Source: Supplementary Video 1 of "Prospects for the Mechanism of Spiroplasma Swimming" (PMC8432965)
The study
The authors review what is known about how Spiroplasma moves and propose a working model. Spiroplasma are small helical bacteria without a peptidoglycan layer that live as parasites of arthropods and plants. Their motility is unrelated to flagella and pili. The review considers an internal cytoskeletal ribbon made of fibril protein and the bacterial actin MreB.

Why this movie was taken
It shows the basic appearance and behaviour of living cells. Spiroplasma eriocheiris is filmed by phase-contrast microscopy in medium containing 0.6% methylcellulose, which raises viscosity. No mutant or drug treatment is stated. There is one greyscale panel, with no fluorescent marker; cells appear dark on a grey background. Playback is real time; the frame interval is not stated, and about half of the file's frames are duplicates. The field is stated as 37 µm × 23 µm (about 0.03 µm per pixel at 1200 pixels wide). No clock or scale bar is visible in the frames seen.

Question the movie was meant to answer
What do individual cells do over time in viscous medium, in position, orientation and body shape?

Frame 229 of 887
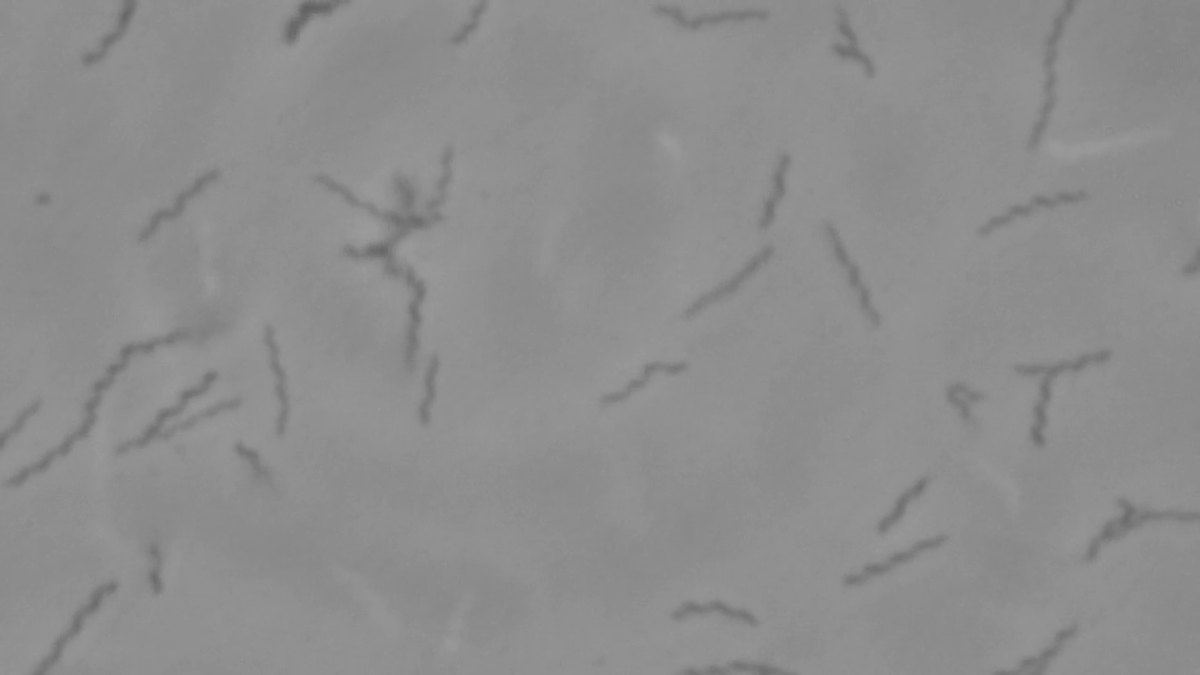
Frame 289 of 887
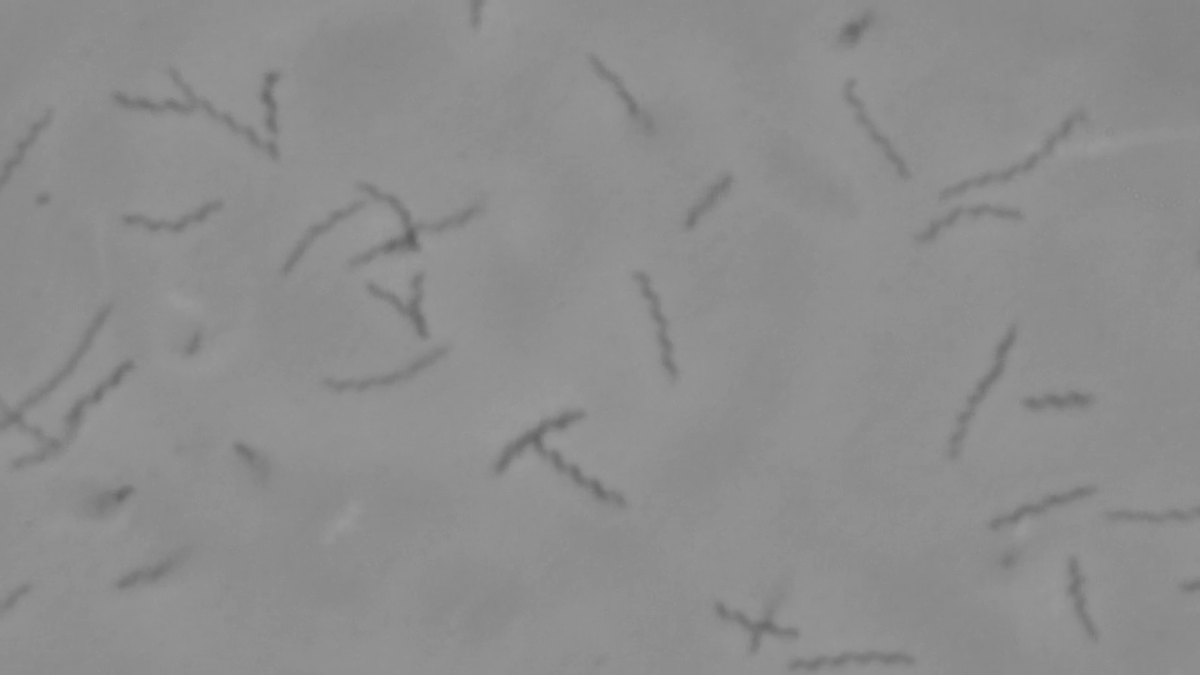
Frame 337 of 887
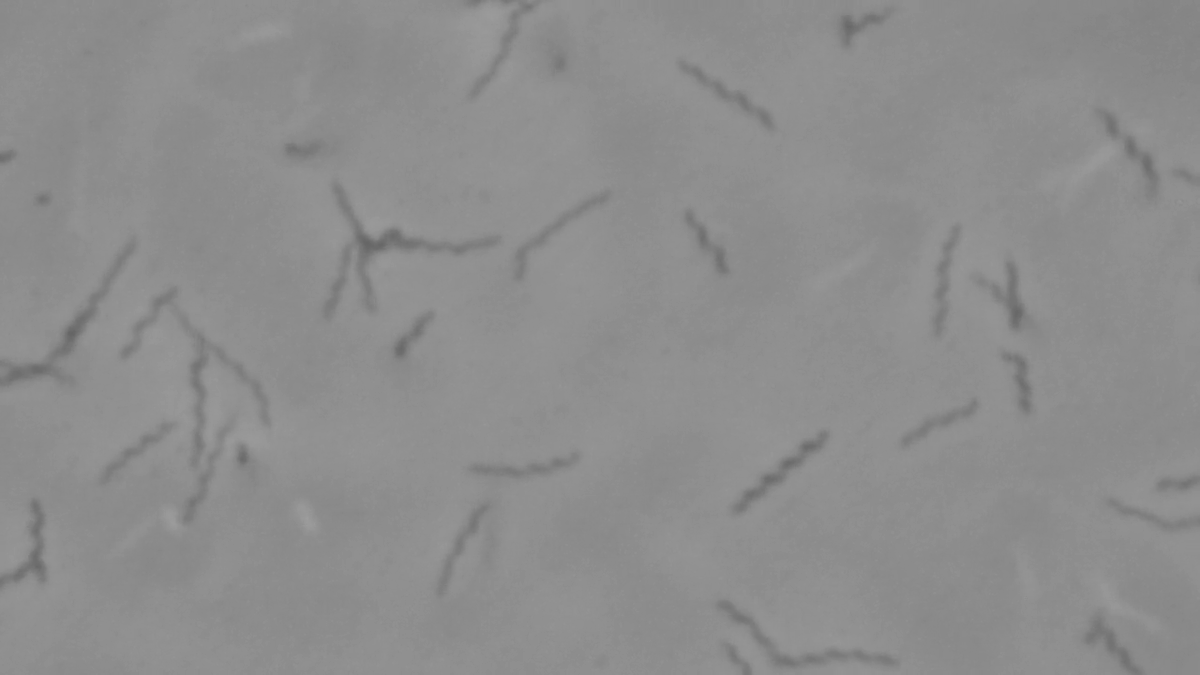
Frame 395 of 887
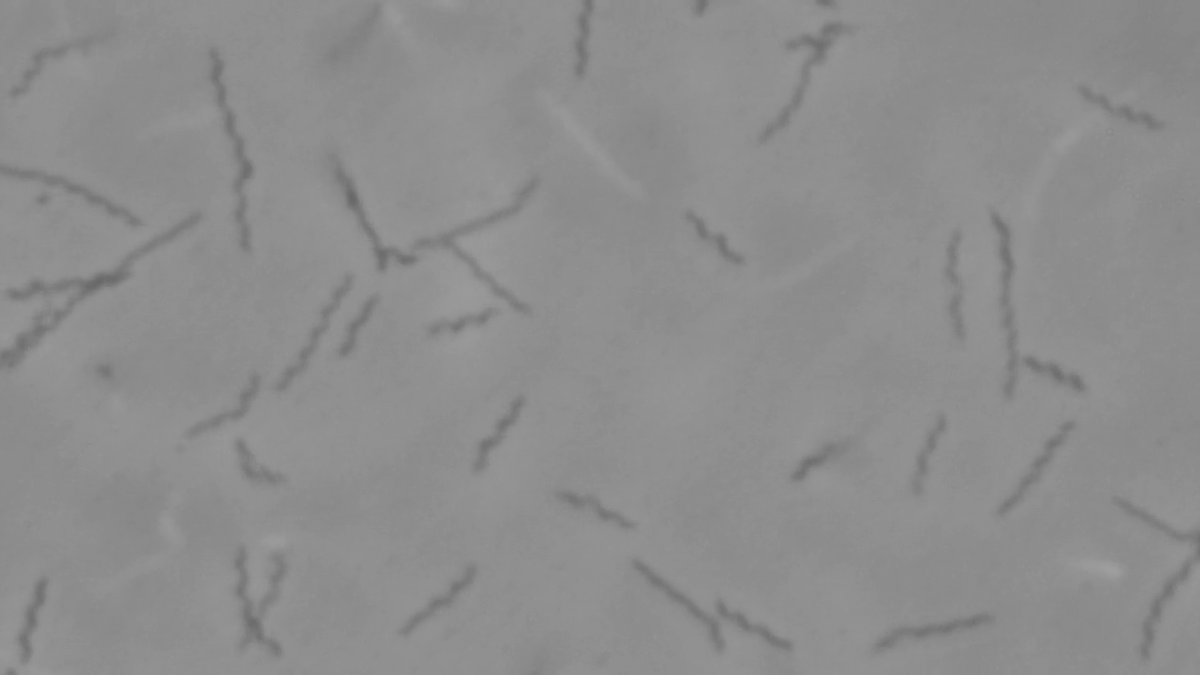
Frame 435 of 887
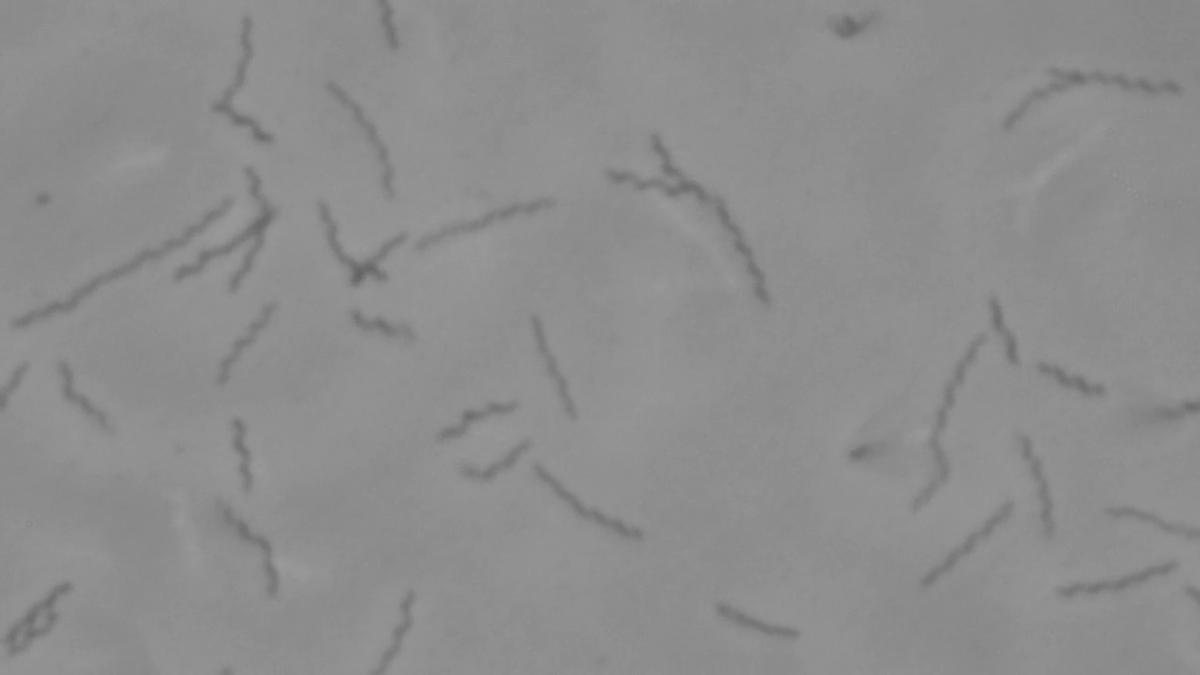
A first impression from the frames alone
A compact dark body holds one place for about three quarters of the movie, probably a cell held by one pole and standing on end. Seen: from about 203 to the end, nearly every sheet frame has a short, dark, often blurred body at this spot. It changes between a dot, a short zigzag and a small branched shape, and stays within roughly 1 µm. Passing cells touch it (around 395, 735 and 887) and most move on. It is less clear near 709 and 760. A similar compact or short cell lies nearby at about 178-191, so it may have arrived then. The notes do not mention it. Inference: this is a second active cell attached by one pole with its axis tilted toward the objective. If so, surface attachment is a recurrent behaviour, not a peculiarity of the lower-left cell. Other work reports S. eriocheiris sometimes attaching to glass while still switching.

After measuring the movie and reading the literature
A bacterium held to one spot has three arms
The dark body near the top edge is one living, constantly bending three-armed Spiroplasma that arrived as a unit and stayed at one spot for about 70% of the movie; why it has three arms (branched, folded on itself, or two short cells joined) cannot be settled from this single movie.

What could not be tested comes first. There is no focal stack, so attachment to glass is inferred; no membrane or DNA label, so one cell cannot be told from two; and no second movie. The one test of 'held by a pole' that could be run came out against it: in 108 three-ended frames the pivot is at an arm tip only in 25, at the junction only in 46, near both in 19 and neither in 18.

The body itself is real and alive, 1 of 1. It enters from the top edge near frame 155, settles by about 263 and stays to 887. Its site is covered in 98.7% of frames, as for a held cell and a speck (100%) and unlike ordinary positions (at most 12.5%), and was empty before it came. Frame sheets show one object, not a relay.

It is not a plain cell on end. Three or more ends are seen in 111/204 scorable frames, against 2/267 and 3/204 for two ordinary held cells; 93 show two ends and 109 of 313 could not be scored. Three ends were already present in 3 of 5 scored frames on arrival. The dot seen by the first reader is this body foreshortened.

The cause of the third arm is untested. Y-shaped Spiroplasma in fixed samples were read as longitudinal division (PMC4981714). Two other three-armed objects swim here. In one, C, the start is visible: two ends in 23/23 frames to 645, three from 647, with darkness 13.4k then 13.2k and no neighbour within 110 px. Two cells meeting usually give 1.85 times the larger (n=72), though the low tail reaches 1.17. The new arm is 1.46 times as dark at first. This suggests a cell folding on itself. Against it, C's darkness climbs to 1.27 times its earlier median by 657, the doubled-arm length overshoots (118 vs about 109 px), and later arm lengths fit a plain third arm (109.5) better than a doubled one (126). It is one event in one cell. For the held body the sign is weak: ratio 1.23, and peak darkness 30.5 close to a straight held cell's 95th percentile of 29.6. Branch (0.33), joined pair (0.32) and fold (0.28) stay open.

Holding is known: S. eriocheiris cells attach to glass and keep switching (PMC5289999). The source text read and Figures 1 and 3 do not mention held or three-armed cells. What is left as new is a live, held, active Y, and one straight-to-Y event. A membrane label with fast focal stacks would decide.

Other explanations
1. Straight cell on end, held by a pole. Against: held straight cells show three ends in 2/267 and 3/204 frames, this body 111/204. 0.05.
2. Branched cell or longitudinal-scission fork. For: Y in flight and when held, about one cell of darkness. Against: unequal arms (1.21, 0.86, 0.54 um), no separation seen in 1 of 1. Origin not seen. 0.33.
3. One cell folded on itself, third arm doubled. Support is one event in another cell, C (1 of 3 three-armed objects; the start of the other two was not seen): two ends in 23/23 frames to 645, three from 647. Darkness 13.4k at 645, 13.2k at 647; no other object within 110 px in the 5 frames before. Positive control: when two isolated cells touch, joint darkness is 1.85x the larger (median, n=72; 5th percentile 1.17), frame-to-frame noise of one cell 0.78-1.22. C's new arm is 1.46x as dark at 647-705. Against, for C: darkness then climbs to 15.1k at 657 (1.27x the earlier median, inside the low tail of two-cell contacts); doubled-arm length 118 px overshoots the straight length of about 109 (101 plus tips), and at 707-755 the plain sum of arms (109.5) fits and the doubled sum (126) does not; the darkness ratio falls to 1.21. Against, for the held body: no folding seen; ratio 1.23 is biased upward by sorting; peak darkness 30.5 barely exceeds the held straight control (median 26.2, 95th percentile 29.6). B shows only 1.12 (n=7). Held body 0.28.
4. Two short cells joined. Clusters persist in this field and 1.26x darkness allows it. Against: no separation seen. 0.32.
5. Succession of cells, debris or repeated frames. Excluded. 0.02.

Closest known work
Nearest for holding: PMC5289999 (opened): S. eriocheiris cells occasionally attach to glass and keep switching (Fig. 4F, Movie 5; movie and figure not opened). Same: held active cell. Differs: buffer with methionine; no three-armed cell in the passages read.
Nearest for shape: PMC4981714 (opened): Y-shaped S. poulsonii, up to 30% of cells, with cytoplasmic continuity by EM and FtsZ at the fork; Y also in S. citri; cites branched forms in a crab Spiroplasma. Differs: fixed cells, two equal arms, live imaging of division not possible.
Also opened: PMC7609405 (tip attachment, division mode unresolved), PMC9663586 (branching in engineered Mycoplasma), PMC11987601 (S. eriocheiris FtsZ), PMC6244147, PMC5988712, PMC13310574: no held Y cell in the passages returned.
Left as new: a live, active Y-shaped unit held at one spot in S. eriocheiris, and a straight cell becoming three-armed. Searches for folding or supercoiling in Spiroplasma found nothing matching; that covers titles and abstracts in open papers only.

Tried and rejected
- Fixed particle under the body: pivot occupied in 2% of frames before 201.
- Relay of visitors: excluded by frame sheets.
- Third arm as a segmentation quirk: held controls 2/267 and 3/204.
- 'Held at one pole': not upheld, 25/108 tip only.
- Peak darkness as a sign of folding in the held body: dropped, a held straight cell reaches nearly the same value.
- Conserved darkness as proof of one cell in C: weakened, it rises to 1.27x by 657 and the single-cell noise is wide.
- B (201-359): free Y with a long stem; tracked mass includes partial masks, undecided.
- Time in seconds: not given, frame rate not stated.

